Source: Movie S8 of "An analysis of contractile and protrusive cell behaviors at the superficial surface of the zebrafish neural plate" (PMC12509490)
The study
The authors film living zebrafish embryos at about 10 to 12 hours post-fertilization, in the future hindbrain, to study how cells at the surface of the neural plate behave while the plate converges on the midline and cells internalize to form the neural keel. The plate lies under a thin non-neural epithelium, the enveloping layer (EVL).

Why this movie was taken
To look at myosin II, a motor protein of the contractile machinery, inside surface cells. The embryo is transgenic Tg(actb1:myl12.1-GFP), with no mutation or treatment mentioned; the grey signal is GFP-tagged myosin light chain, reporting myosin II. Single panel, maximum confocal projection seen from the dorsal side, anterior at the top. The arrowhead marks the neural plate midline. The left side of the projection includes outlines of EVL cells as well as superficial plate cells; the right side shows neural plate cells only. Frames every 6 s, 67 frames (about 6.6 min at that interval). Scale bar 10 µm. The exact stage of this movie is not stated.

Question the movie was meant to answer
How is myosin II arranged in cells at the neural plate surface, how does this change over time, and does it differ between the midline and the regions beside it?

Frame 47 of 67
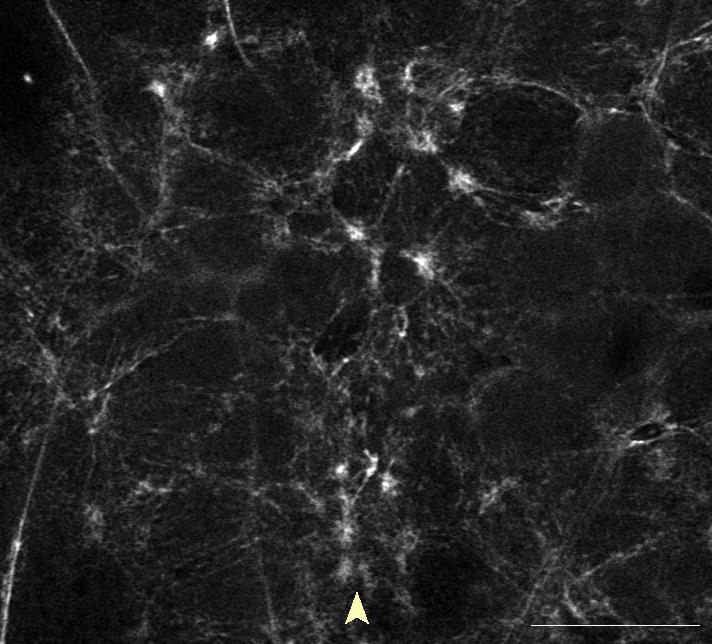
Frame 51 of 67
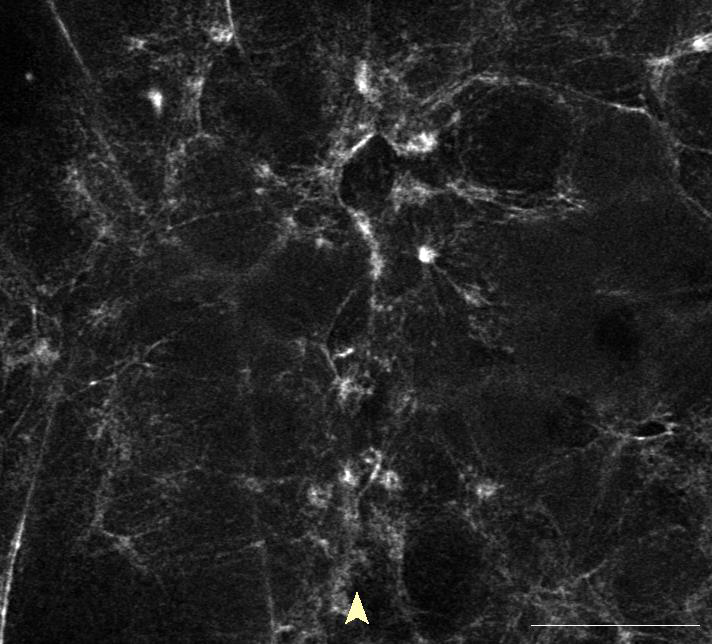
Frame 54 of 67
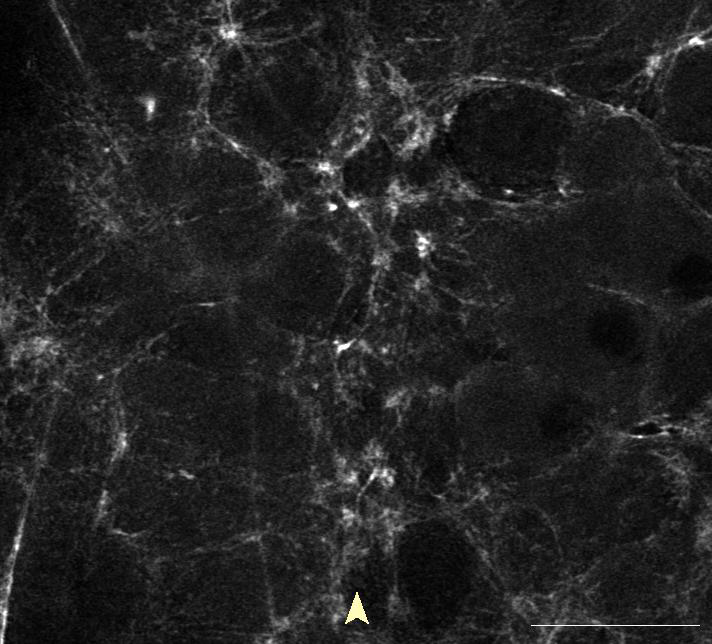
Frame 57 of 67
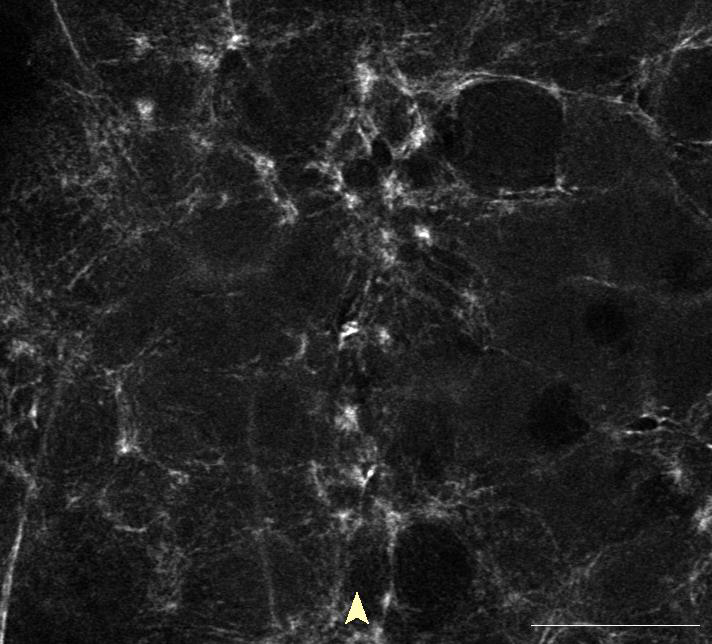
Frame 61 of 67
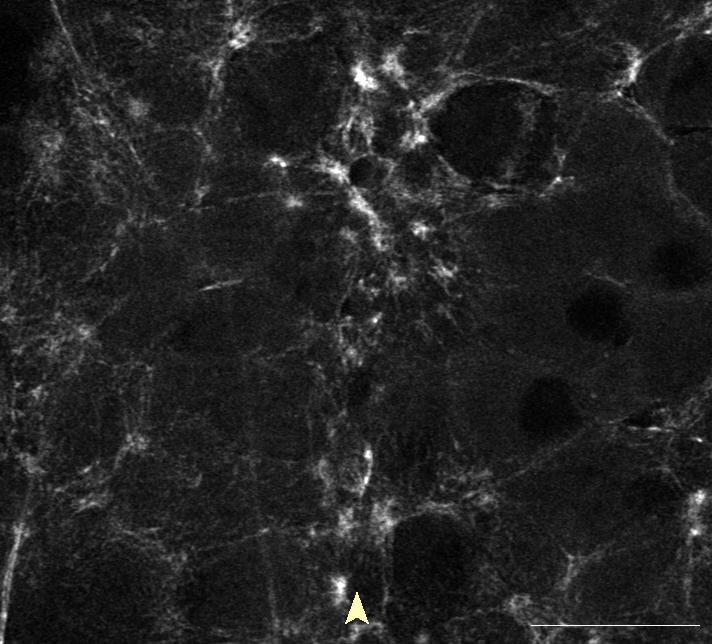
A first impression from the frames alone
A very dark midline opening shrinks almost to nothing in about two minutes. Seen: the oval sharpens by frame 50, when it is roughly 3.4 by 4.8 µm by eye against the scale bar. It becomes smaller and rounder through frames 53-57, is about 2 µm across at frame 61, and is hardly visible at frame 67. Bright foci and strands stay around its edge and change identity as it shrinks. Its interior looks darker than nearby cytoplasm, which in a maximum projection means little signal at any sampled depth. Inference: it could be a closing fluid gap, the last exposed surface of an internalizing cell, or a space split up by new mesh. It is the clearest sustained closure in the movie and is followed through several local myosin cycles.

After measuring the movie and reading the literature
A midline cell surface shrinks nearly to nothing
In one living zebrafish embryo, a myosin-rimmed patch on the neural plate midline shrinks about twelve-fold in under two minutes, most likely the last exposed surface of a cell sinking into the tissue, a behaviour the authors already describe with other labels.

As the fish neural plate narrows, cells on its midline give up their exposed surface and sink inside. The first reader flagged a dark oval on the anterior midline of a myosin movie that closes in about two minutes, leaving open whether it is a gap, a cell surface or a covered space. The deciding tests, z-slices and a membrane label, cannot be run on this projection.

The shrinkage is real for this one oval. Contours with randomised starts and smoothing give 12.1 µm² at frame 50, 7.4 at 55, 2.4 at 59 and 1.0 at 67, about twelve-fold in 102 s. Brightness is steady and no frames repeat. Two of two other round domains, traced the same way, stay large (20-35 and about 36-42 µm², with one visible mis-trace).

Three corrections follow. The oval is not unusually dark: its interior, about 21-25 grey levels, matches two quiet patches (22-29) and exceeds an area outside the tissue (4-6). It appears to be the late stage of a larger domain, about 25 µm² at frame 4, though its edge blurs at 40-45. And it splits: at 54-57 a strand cuts off a small darker slot, which then vanishes. It rebounds slightly at 59-61, and about 1 µm² is left when the file ends.

The best reading is the last exposed surface of an internalizing cell (inference, about 70%). A fluid gap fits poorly with the interior signal; midline spaces seen by EM look much smaller (Fig 7F). Mesh covering an opening contributes at the split and cannot be excluded. A second ring, on the posterior midline, shrinks from 4.2 to 1.5-1.8 µm² and is then lost in mesh while its interior brightens, so it is only a partial repeat. None of four other movies opened could show the same event with myosin.

The paper already reports this behaviour with other labels: an internalizing cell in Fig 1G and shrinking-area traces in Fig 4C. Araya 2019 showed progressive surface loss and a myosin requirement. I found no trace of myosin against area for one disappearing cell in what I read. Here rim myosin rises (64 to 83) early in the shrinkage while the interior dims, but the interior later brightens, no correlation is significant, and rim level does not predict rate (p=0.56). The authors say it is unknown whether the internalizing cell or its neighbours contract; this single event does not decide it.

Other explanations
Fluid gap closing, about 10%. For: wild-type plates have some intercellular spaces (Fig 6K), and EM at 12 hpf shows spaces under the EVL at the midline (Fig 7F). Against: interior at cytoplasm level, and the EM spaces look about 1 µm wide by eye, much smaller than the 12 µm² oval. A maximum projection could fill a gap with signal from another depth. The small darker slot at 55-60 is a better gap candidate, but darkness is not specific. 
Mesh from another layer covering an unchanged opening, about 18%. For: the strand at 54-57 does cross the oval, and the posterior ring is lost in mesh with interior signal rising. Against: at 48-55 the sharp rim moves inward and area falls gradually. No z-slices, so not excluded. 
Segmentation, focus or bleaching artefact, under 3%.

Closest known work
Nearest: PMC12509490 (source, opened): same tissue and process, shrinkage and internalization shown with Cdh2 and membrane labels; what is left is only a myosin-labelled view of one late event. 
PMC6372647, Araya 2019 (opened by keyword): medial cells in the same tissue progressively lose dorsal surface and leave the imaging plane, myosin II is required, same transgenic line; no single-cell myosin-area trace in the passages read. 
PMC10659374 (opened by keyword): medial-apical myosin patches in constricting midline cells of the anterior zebrafish neural plate; different region, and medial rather than rim myosin. 
PMC10171865 (opened by keyword): ratchet-like pulsed apical constriction in ingressing mouse epiblast cells; different animal and tissue.

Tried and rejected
Fixed-threshold watershed: fragmented before frame 53. Darkness as proof of a gap: interior is near cytoplasm level. Rim myosin predicting shrink rate: no correlation. The posterior ring as a second full closure, first judged by eye: tracing shows shrinkage to 1.5-1.8 µm² and then loss in mesh, so I downgraded it. Following a disappearance in S2: resolution too low at a few µm².

